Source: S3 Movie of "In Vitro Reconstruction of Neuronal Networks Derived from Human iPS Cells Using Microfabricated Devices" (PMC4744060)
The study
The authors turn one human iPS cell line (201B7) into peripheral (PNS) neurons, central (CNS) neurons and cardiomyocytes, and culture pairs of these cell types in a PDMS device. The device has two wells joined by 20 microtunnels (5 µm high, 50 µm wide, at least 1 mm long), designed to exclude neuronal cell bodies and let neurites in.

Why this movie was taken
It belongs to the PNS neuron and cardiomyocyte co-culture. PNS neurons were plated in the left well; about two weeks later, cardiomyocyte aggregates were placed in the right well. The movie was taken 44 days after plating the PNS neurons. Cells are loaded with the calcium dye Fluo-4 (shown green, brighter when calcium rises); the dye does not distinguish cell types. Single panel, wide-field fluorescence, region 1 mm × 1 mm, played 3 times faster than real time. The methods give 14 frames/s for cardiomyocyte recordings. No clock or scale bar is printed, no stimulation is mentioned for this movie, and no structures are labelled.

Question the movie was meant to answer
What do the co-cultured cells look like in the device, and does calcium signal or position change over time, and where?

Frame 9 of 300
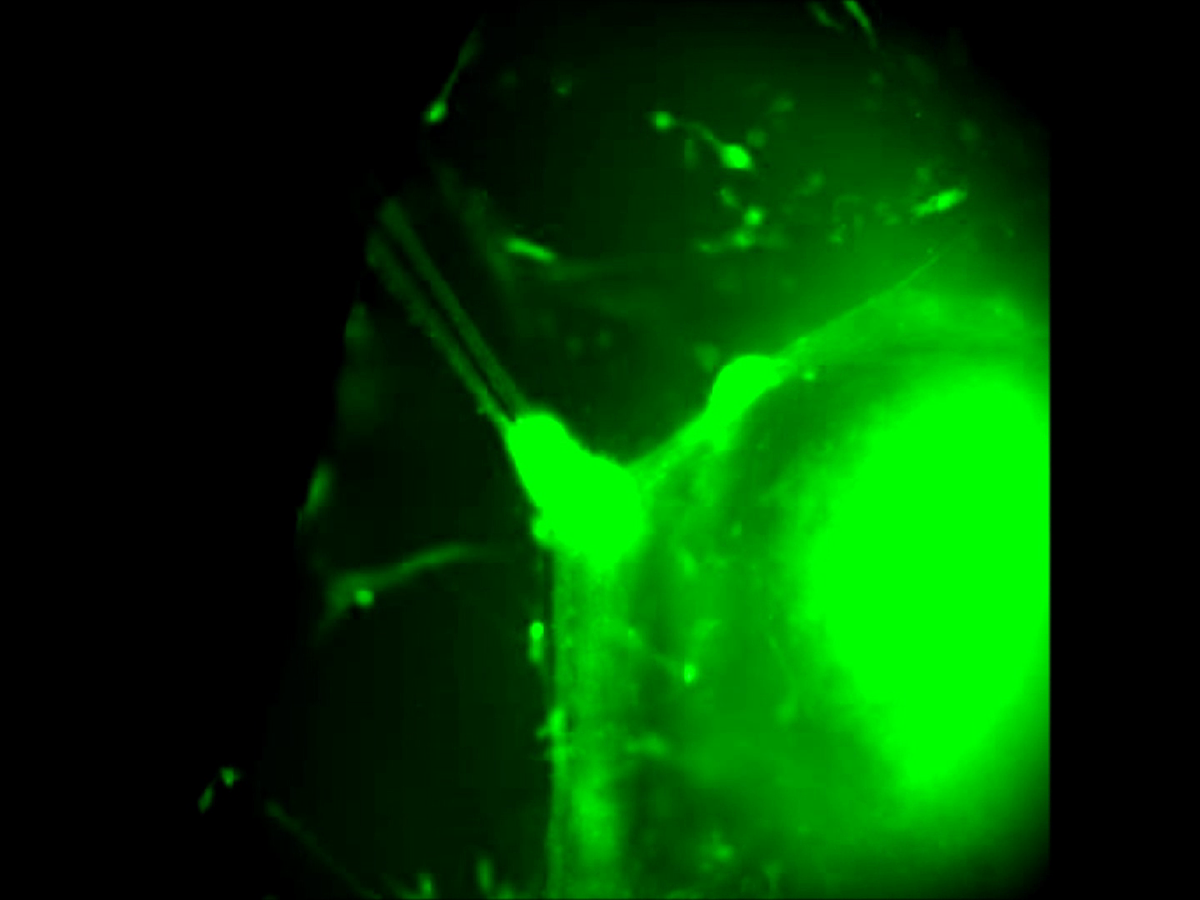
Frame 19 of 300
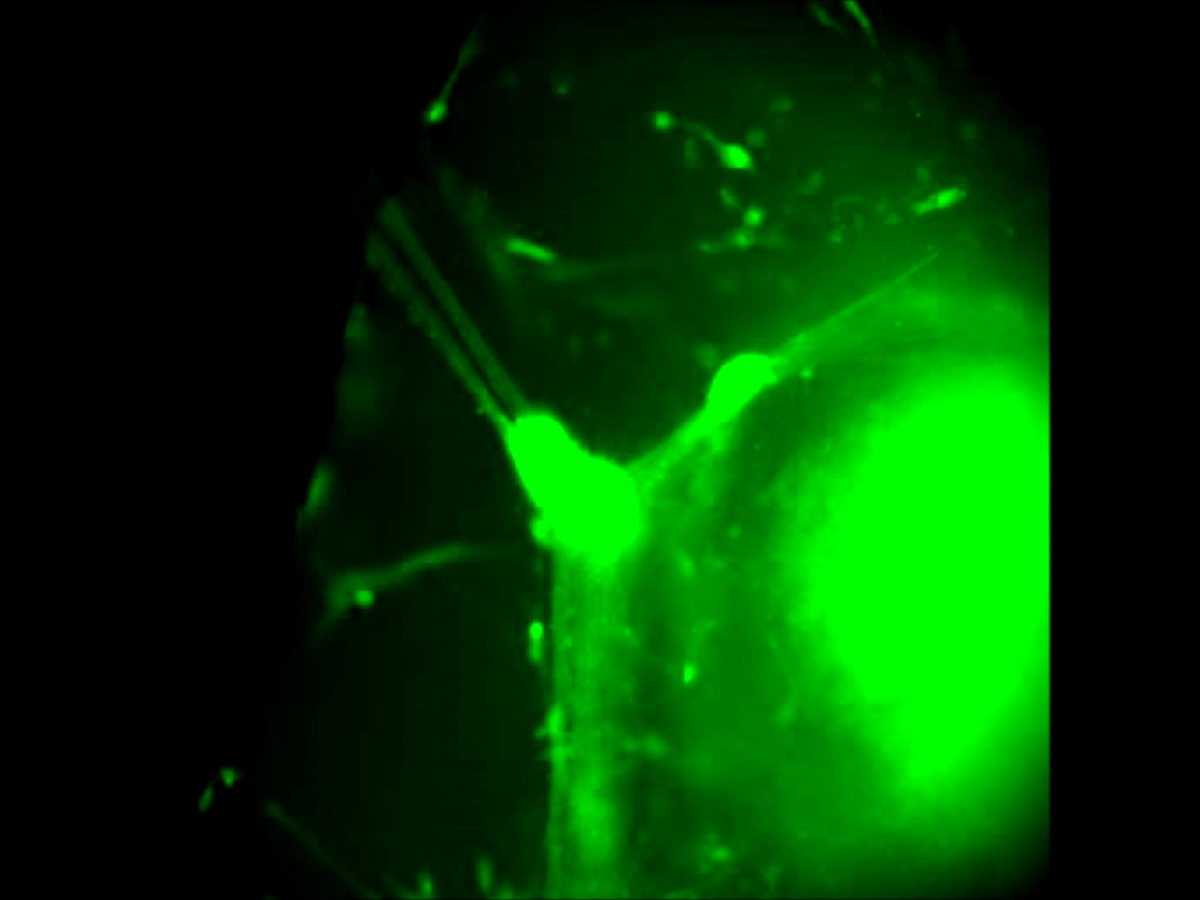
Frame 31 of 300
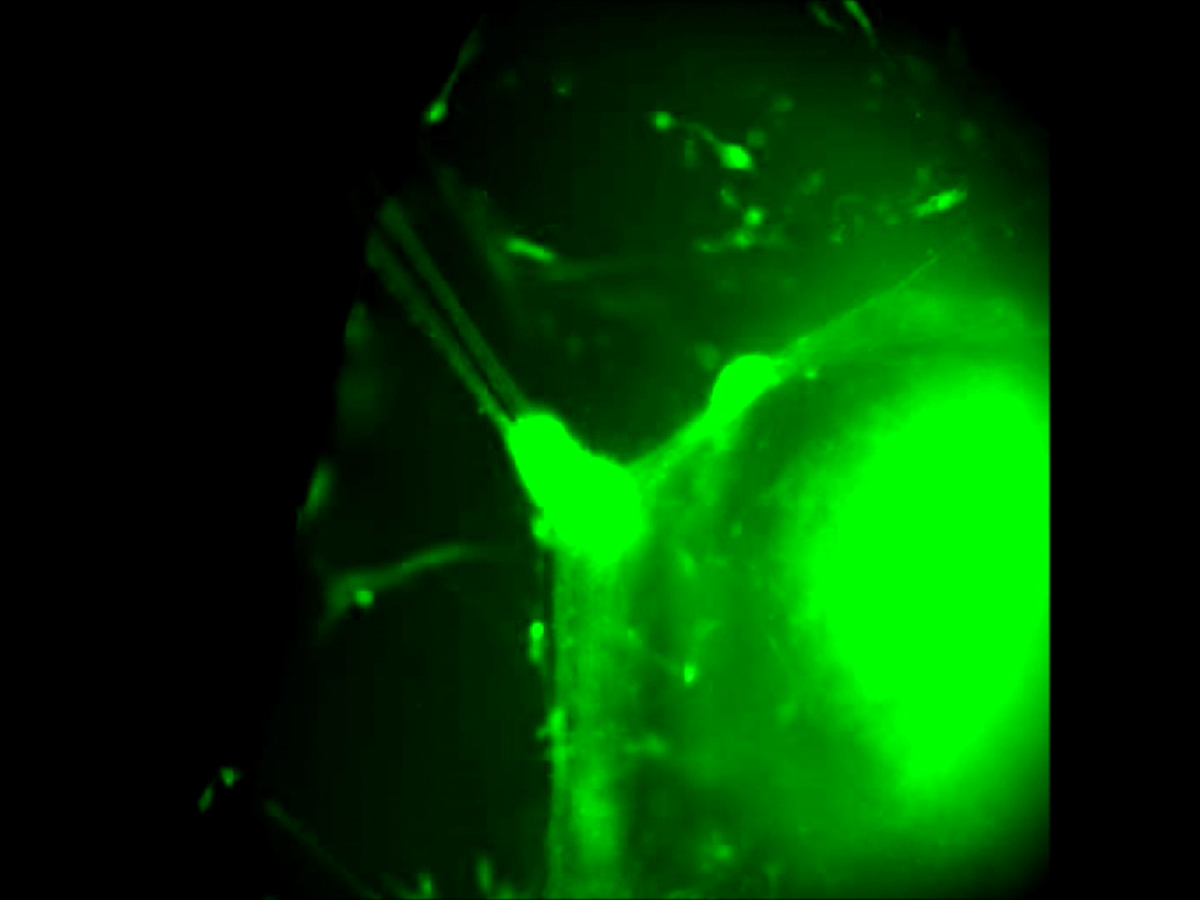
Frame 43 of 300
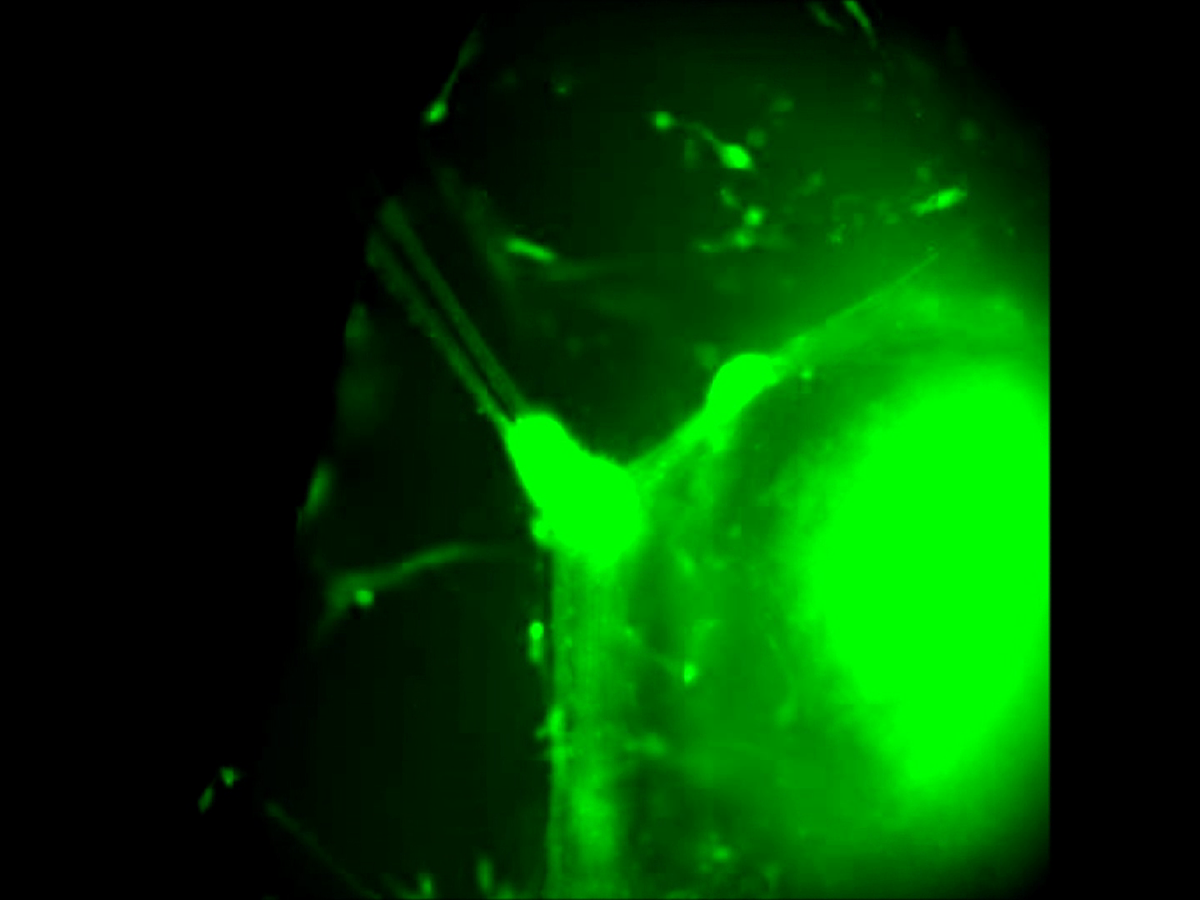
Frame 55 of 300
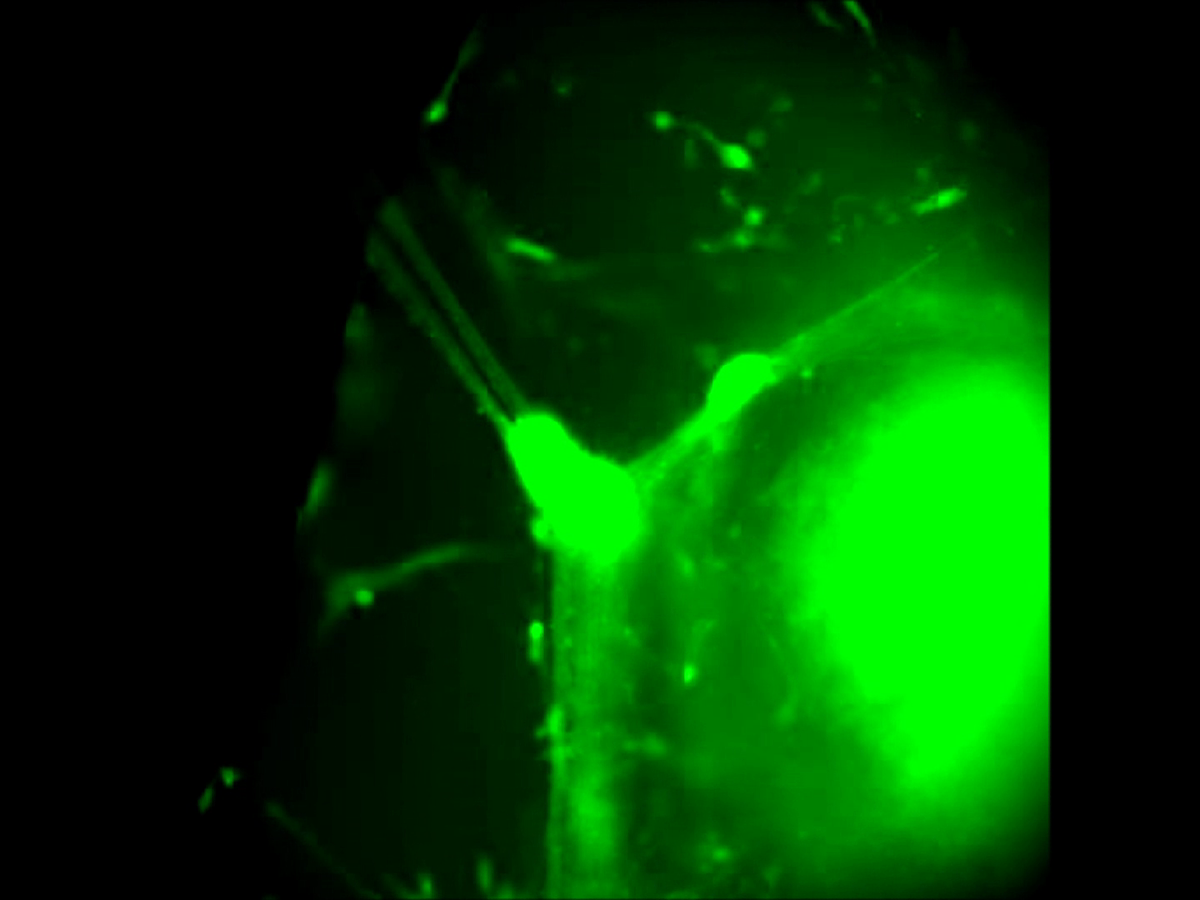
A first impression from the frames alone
All 14 beats fit one uninterrupted clock, so the pauses look like silently skipped ticks. The onsets in my notes (7, 25, 43, 61, 95, 113, 131, 149, 165, 183, 202, 221, 255, 273) all lie within about 1.6 frames of one grid with a period near 17.7 frames, if slots near 78 and 237 are left empty. Each image is stored twice, so this misfit is smaller than one image. My earlier remark that both pauses are 2 frames short of two cycles is therefore within sampling error and is not evidence against exit block. The next tick, near 291, is also empty up to frame 299, which suggests a third skip (slots 5, 14 and 17). Phase kept across a missing beat is expected if a pacemaker keeps firing and the impulse fails to leave it. A reset pacemaker, or one with a single slow depolarisation, would match the grid only by chance. Intervals do not shorten progressively before the pauses, so a Wenckebach-type pattern is not evident. The mechanism is inference from only two complete pauses.

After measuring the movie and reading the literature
Lab-grown heart tissue skips beats, slightly off-clock
In one movie, a clump of human stem-cell-derived heart muscle twice left out a beat and resumed near, but about a tenth of a beat before, the moment its old rhythm predicted, so the movie does not show that a hidden, undisturbed clock kept ticking.

What cannot be tested comes first. Whether a pacemaker kept firing during the pauses needs an electrical recording, and the movie holds one aggregate with two complete pauses. Mechanism is inference.

The skipped beats are real. The unsaturated tissue gives 14 sharp calcium transients in 150 distinct images. Eleven single intervals average 9.01 images (SD 0.31); two long ones last 17.11. A further beat due near image 144.6 had not come by the last image, 149. All readable regions drop the beat together.

The reader's grid is also there: with two empty slots, 14 of 14 onsets fall within 0.38 image, and random pauses fit this well in 0.5% of simulations, a figure flattered by choosing the pattern afterwards.

The step from a good grid to an undisturbed clock fails. The reader called the shortfall of the pauses sampling error. But 2 of 2 pauses are 0.9 image shorter than two mean cycles and shorter than 8 of 8 sums of adjacent intervals, if only by 0.06 in one case. A steady clock with the measured jitter produces both shortfalls in 0.14% of runs. Onsets run late before each pause and early after it. Against this, the second pause lies within the error of a forward prediction from its own run, and two pauses are few.

A short pause followed by a longer interval is described for exit block with changing delay. Here the two intervals after the pauses are the two longest singles. The shortening that should precede the pause is absent. The two pauses are also nearly equal, which suits a fixed escape interval or a reset as well. Post-pause beats are the largest, 2 of 2, which does not separate these readings.

I looked for a pacemaker signal in the empty slots: no rise above 16% of the local beat in 67 regions, with injected 20% events recovered. The edge of the saturated core was quiet, but its inside cannot be read and small sites would be missed. Loss of one image per pause would restore the clock; the decay curves argue against loss early in the pauses but cannot exclude it in the last few images.

The paper's text as read does not mention this rhythm, and its only cardiac trace is from a day-16 aggregate alone. S1 and S2 are too short to test recurrence. The nearest opened paper is the Wenckebach case report; exit block in dogs and irregular cardiomyocyte clusters are also known. What remains is one unreported example of a familiar kind; nothing implicates the neurons.

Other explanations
(1) Pacemaker reset, or a slower backup pacemaker ending the pause: about 30%. FOR: the two pauses agree within 0.01 image by template and 0.03 by half-rise, while singles vary by 0.31 SD; a difference under 0.03 arises in 4-5% of simulated skips. AGAINST: only two pauses; a backup period so near two cycles is a coincidence. Activation maps show no gross change after pauses but are too coarse in time to locate an origin.
(2) Pacemaker that sometimes fails to fire, without block: about 15%. FOR: wandering intervals, one of 8.21. AGAINST: both pauses sit at 1.90 cycles.
(3) One image missing from each pause in the published file: about 10%. FOR: adding one image gives 18.11, exactly 2 x 9.05 for the first pause, and 9.21 for the 8.21 interval. AGAINST: storage in pairs is unbroken. Test run: a fitted gap improves the real pauses 1.5- and 1.8-fold, less than for nearly every image I deleted as a control in the earlier part of the pauses (2.0- to 8.2-fold), but deletions in the last three or so images are not detected. So late loss is not excluded.
(4) Inhibition by the PNS neurons: under 5%; no stimulation, no neuron-specific signal; untested.
(5) Bleaching, focus, saturation or codec creating the skipped beats: rejected; the decline is smooth and the missing beats are absent in every readable region.

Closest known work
NEAREST, PMC12905712 (opened): human sinoatrial Wenckebach on ECG. Same: a dropped beat, a pause short of a multiple, a longer next interval. Differs: patient, with progressive shortening, absent here. What is left as new: one example in a human iPS cardiac aggregate, mechanism untested.
PMC11099791 (opened, passages): clustered beat intervals in dogs attributed to exit block, with a computer model. Differs: in vivo, 24-hour records.
PMC8178324 (opened, passages): fluctuating beat intervals in mouse and human ES cardiomyocyte clusters, and changed intervals on joining two clusters. Same: irregular spontaneous beating in vitro. Differs: passages read do not analyse skipped beats or phase.
PMC6773847 (opened by keyword): beat-rate variability and antiarrhythmic drugs in hESC/hiPSC cardiomyocytes; my keywords returned nothing on pauses.
PMC10915086 (opened by keyword): stem-cell pacemaker cells on electrode arrays; nothing on exit block of this kind in the passages.
Not opened, search openings only: PMC6864514 and PMC4244803 (source-sink mismatch), PMC8955890 and PMC13464303 (human neuron-cardiomyocyte co-cultures).

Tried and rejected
Spliced or unevenly repeated frames: none. Different timing in different regions: none. Local event in the empty slots: none above 16% of a beat at 75-px scale, positive controls recovered; the 24-px tests lacked power and the first version was dominated by edges. Change of origin after pauses: cannot be resolved. Missing image: disfavoured in the early part of the pauses, not testable in the last few images. Repeat in S1 and S2: too short. Nine literature searches found no report of this exact pattern in iPS cardiac aggregates; the search covers titles and abstracts only. My first report said seven searches; nine is right.

